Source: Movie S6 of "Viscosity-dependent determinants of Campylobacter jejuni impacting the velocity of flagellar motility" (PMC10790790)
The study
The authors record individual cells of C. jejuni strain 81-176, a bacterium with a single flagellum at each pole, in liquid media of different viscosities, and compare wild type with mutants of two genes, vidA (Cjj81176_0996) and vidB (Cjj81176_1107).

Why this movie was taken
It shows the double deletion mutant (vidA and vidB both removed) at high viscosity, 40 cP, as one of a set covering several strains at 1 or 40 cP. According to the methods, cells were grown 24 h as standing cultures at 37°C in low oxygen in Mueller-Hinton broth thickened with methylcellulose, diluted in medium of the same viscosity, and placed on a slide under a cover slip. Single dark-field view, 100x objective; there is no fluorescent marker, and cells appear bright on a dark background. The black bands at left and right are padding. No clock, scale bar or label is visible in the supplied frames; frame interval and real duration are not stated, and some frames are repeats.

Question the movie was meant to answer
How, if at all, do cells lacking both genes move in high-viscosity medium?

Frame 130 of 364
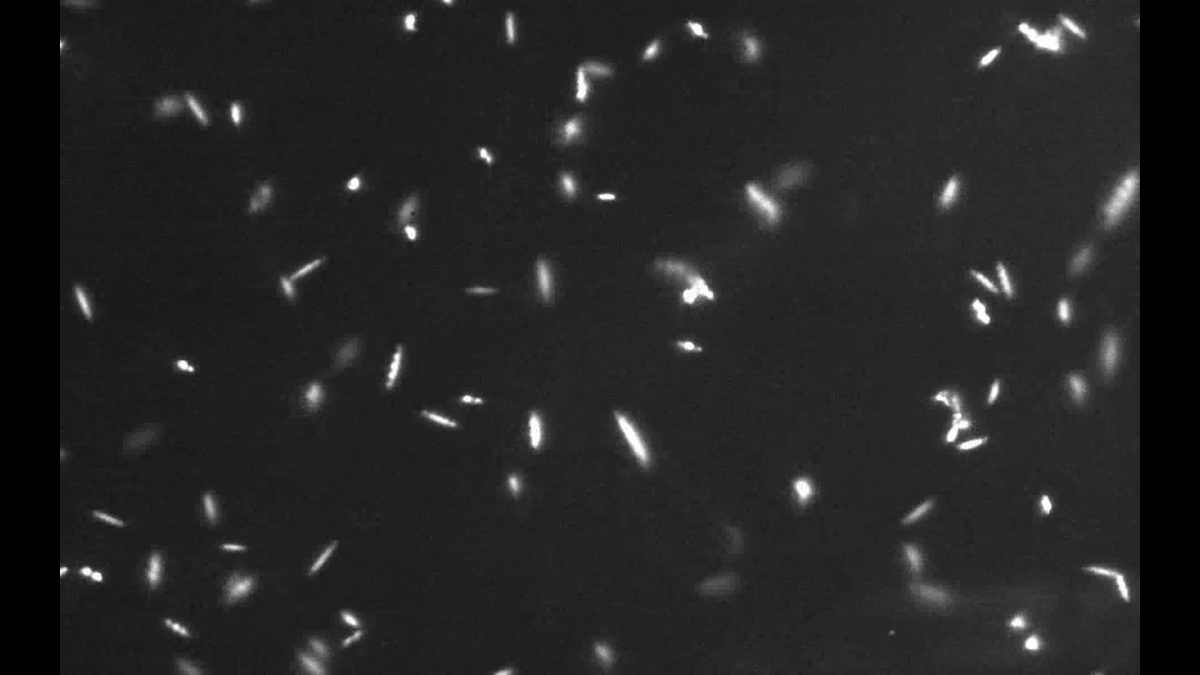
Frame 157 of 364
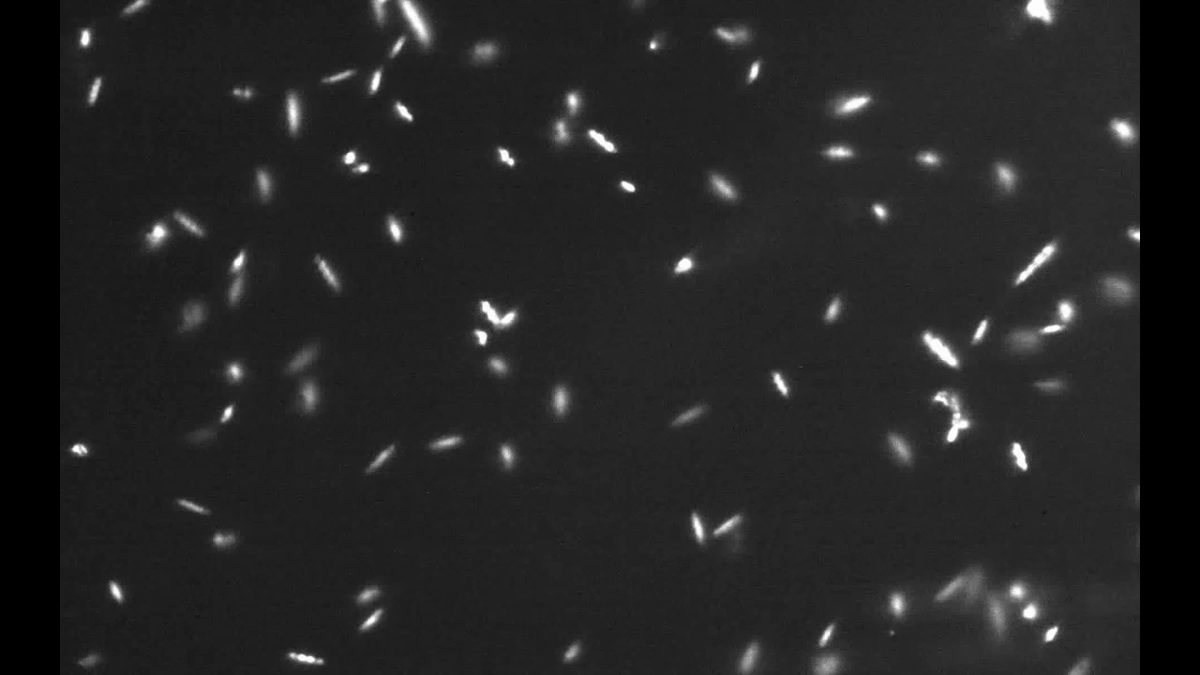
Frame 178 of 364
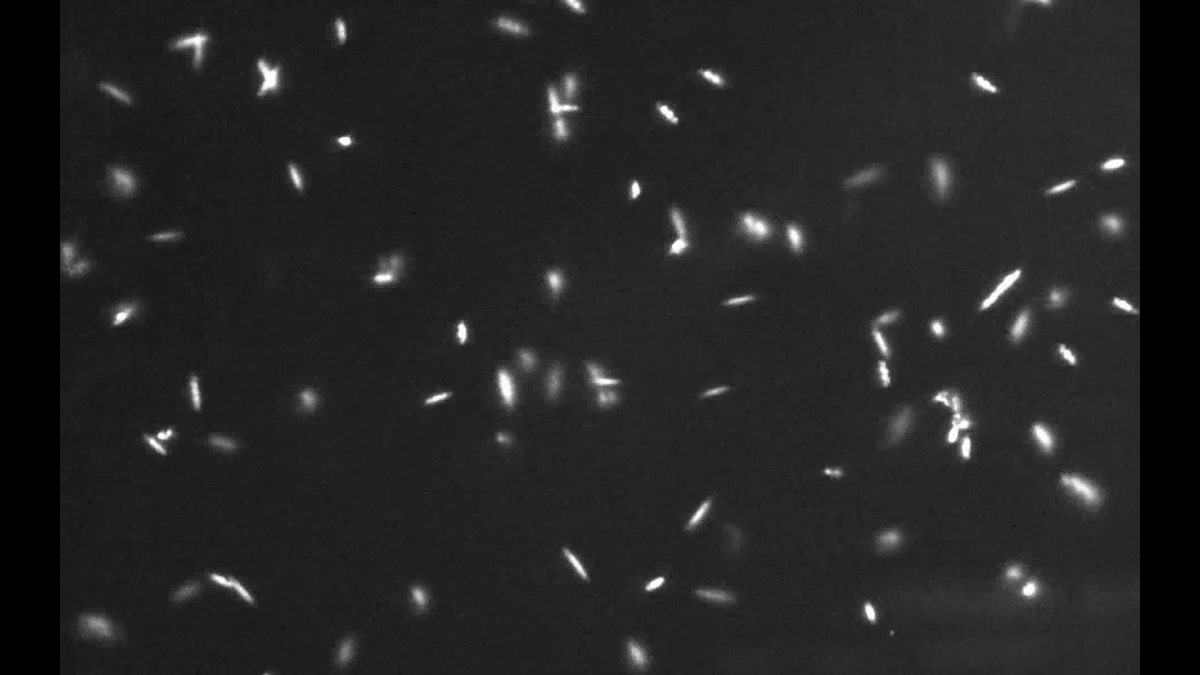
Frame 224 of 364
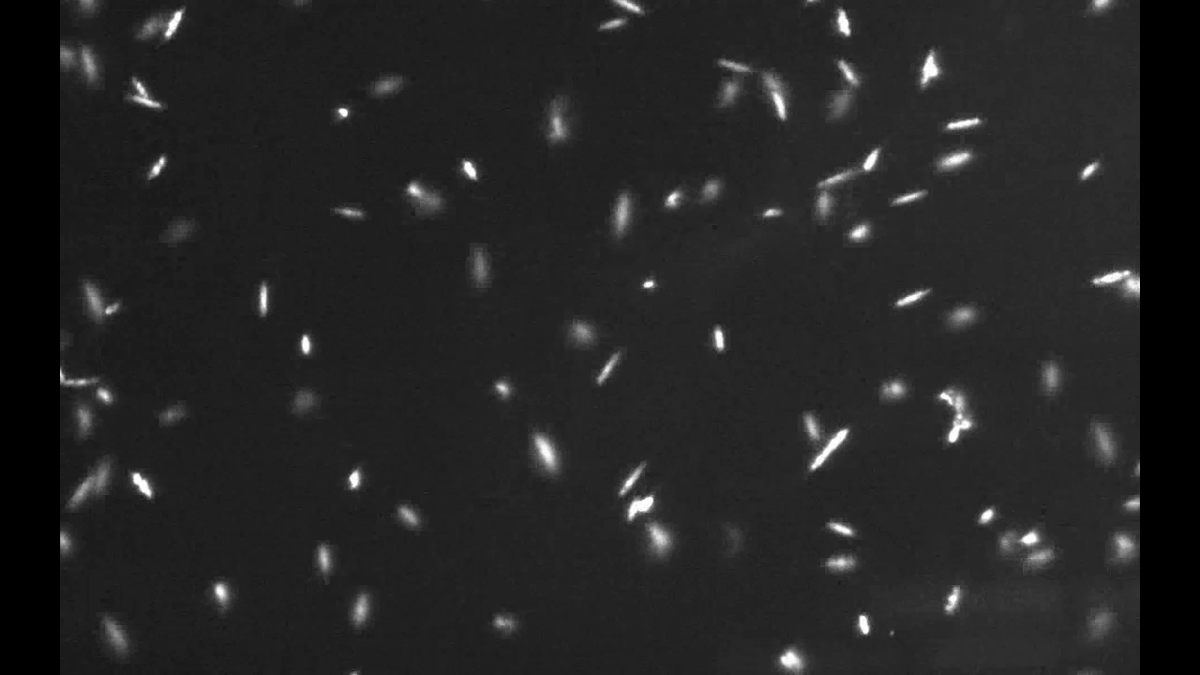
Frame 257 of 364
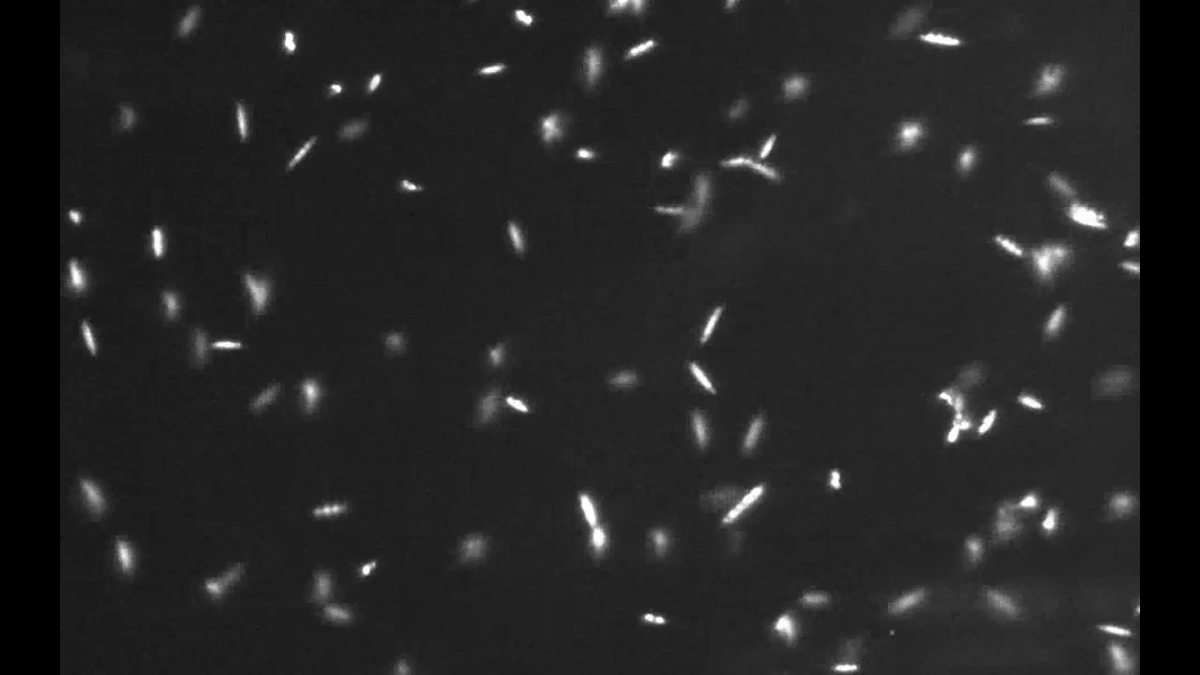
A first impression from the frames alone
One long cell advances by a biased, roughly regular forward-back ratchet along a single line. Read end to end on the contact sheets, the long rod described in pieces in Notes 10-12 and 14-16 is probably one cell. It keeps almost the same body tilt while crossing a large part of the field. Its advance stalls or reverses near frames 135-146, 166-178, 198-208, 239-249 and 281-291, so interruptions come roughly every 30-40 frames, and each retreat is shorter than the run before it. Two features are unexplained: forward runs consistently outlast retreats, and the spacing looks less scattered than random switching would give. Known biology: exchange of leading and trailing flagella lets the cell reverse without turning, and high viscosity slows rotational diffusion, so reversals become steps along one axis. Inference: the two poles may not be equivalent (for example old versus new flagellum, motor bias, or ease of wrapping), giving the cell a preferred front. Whether this relates to loss of vidA and vidB cannot be told here.

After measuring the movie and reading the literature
One bacterium backs up briefly, then goes on
One long Campylobacter cell, of a species with one flagellum at each end, crosses the field along nearly one line by runs of 22-34 frames broken by retreats of only 5-9 frames; this is clear in 1 of 17 tracks tested, and its cause is untested.

What is missing comes first: filaments, pole age and chemical gradients were not visible, and no cheY mutant movie is in the set. The cause of the pattern is therefore untested.

Campylobacter jejuni has a flagellum at each pole. In thick medium it wraps the leading filament round its body and pushes with the trailing one, and reverses by swapping those roles (PMC7332011). If the poles are equivalent, runs in the two directions of one cell should be equally long on average.

The rod picked out by the first reader does not behave so. Two trackers follow it as one cell, with a median disagreement of 1.3 px, and filmstrips show a continuous body. It shuttles on almost one line. Between frames 136 and 322 it makes five complete forward runs of 22-34 frames and six retreats of 5-9 frames, the last at the edge of view. The sets do not overlap. Permutation gives p = 0.0012, about 0.02 corrected for 17 tracks. Repeated frames follow a fixed rule, and the stuck clump stays within 2 px.

Mean apparent speeds are similar in both directions. This weighs against brief, slower clockwise spells without a swap, which PMC7332011 describes for straight mutant cells. It is weak evidence: two retreats are slow, and a shared drift of about 2 px per frame in the forward direction is not excluded. A gradient response is also possible.

The evidence against generality is strong. Only 1 of 17 tracks passes correction; 4 of 17 reach p < 0.05 where about 0.9 is expected, and of the other three, one wild-type track has doubtful identity and two were not checked by eye. Another track in the same movie has 24 intervals with no alternation (p = 0.87). Pooled alternation is absent in double mutant and wild type. No clear case was confirmed in the three other movies opened. Strain dependence cannot be judged. Regular spacing is fair for forward runs, but retreat regularity may reflect the detection limit.

The source passages, Fig 6 and the supplement text report velocity, not reversals; the Fig S1 image was not viewed. Non-exponential run times are known in H. pylori and Vibrio, and a mean reversal rate in C. jejuni. What is left as new is one cell with a lasting preferred front. Labelled filaments, a pole-age marker and dozens of long tracks in a uniform chamber would decide it.

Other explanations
1. Brief clockwise motor episodes without a wrapping swap (about 20%). For: PMC7332011 says for straight pgp1 cells that clockwise rotation is typically brief and slower and makes short reversals; retreats here are short. Against: mean retreat speed is not lower, though two of five are slower than every forward run or close to it (5.2, 6.2 px/frame); the beaded look suggests a helical body (inference). Not excluded.
2. Chemotaxis or aerotaxis lengthening runs in one direction (about 15%). For: predicts long runs one way at equal speed. Against: frames 1-218 track has no net bias, but it lay elsewhere and earlier. No gradient measured; not excluded.
3. Chance selection from symmetric switching (about 13%). For: the reader chose a striking rod; 13 of 17 tracks show no p < 0.05. Against: p = 0.0012, about 0.02 corrected.
4. Drift, repeated frames or identity swap creating the pattern (about 2%). Against: checks.
5. Loss of vidA and vidB as cause: untested. One clean cell in the double mutant and none confirmed elsewhere cannot separate strains.
6. Long or dividing body as cause: untested; body length was not compared systematically.

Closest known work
Nearest: PMC7332011 (opened by passages): C. jejuni 81-176. Same: back-and-forth darting, reversal by swap of the wrapped filament; short reversals in straight pgp1 cells. Left as new: a many-cycle unequal dwell in the two directions of one beaded cell, which I did not see in the passages read.
PMC9665402 (passages): wild-type C. jejuni about 95 reversals/min. Same: single-cell reversals. Differs: a rate only in the passages read, BHI medium.
PMC7834020 (passages): H. pylori wait times are Gamma, speeds differ by direction. Same: asymmetric, non-exponential run-reverse. Differs: different genus, asymmetry in speed.
PMC4640873 (passages): V. alginolyticus dwell times peak at about 0.27 s forward and 0.37 s backward. Same: non-exponential. Differs: one polar flagellum.
PMC6158295 (passages): bipolar H. suis exchanges extended and wrapped bundles. Same: reversal by exchange. Differs: no duration asymmetry in the passages read.
PMC3228812: not opened (search listing only).

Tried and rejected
Nearest-neighbour linking broke too often (2 tracks of 80 or more in the main movie), so oriented-template tracking was used. The first batch included stuck wobbling cells and duplicates, then filtered. Defining forward by net displacement favours long forward runs, so alternate-interval permutation was used.
Results against a general pattern: pooled lag-1 correlation 0.07 in double mutant, 0.00 in wild type, -0.22 (p = 0.02) in vidA on unfiltered tracks; lag-2 correlation near zero in all three. 13 of 17 tracks have p above 0.05.
Weak candidates: wild-type track 163-364 changes apparent body length midway in its filmstrip, so may be an identity swap. vidA track 82-203 (p = 0.029) and double-mutant track 220-311 (p = 0.049) were not checked by eye. Track 220-311 starts soon after 1-218 ends and could be the same cell, so 17 tracks may be fewer than 17 cells.
Phase correlation on the clump failed and was replaced.

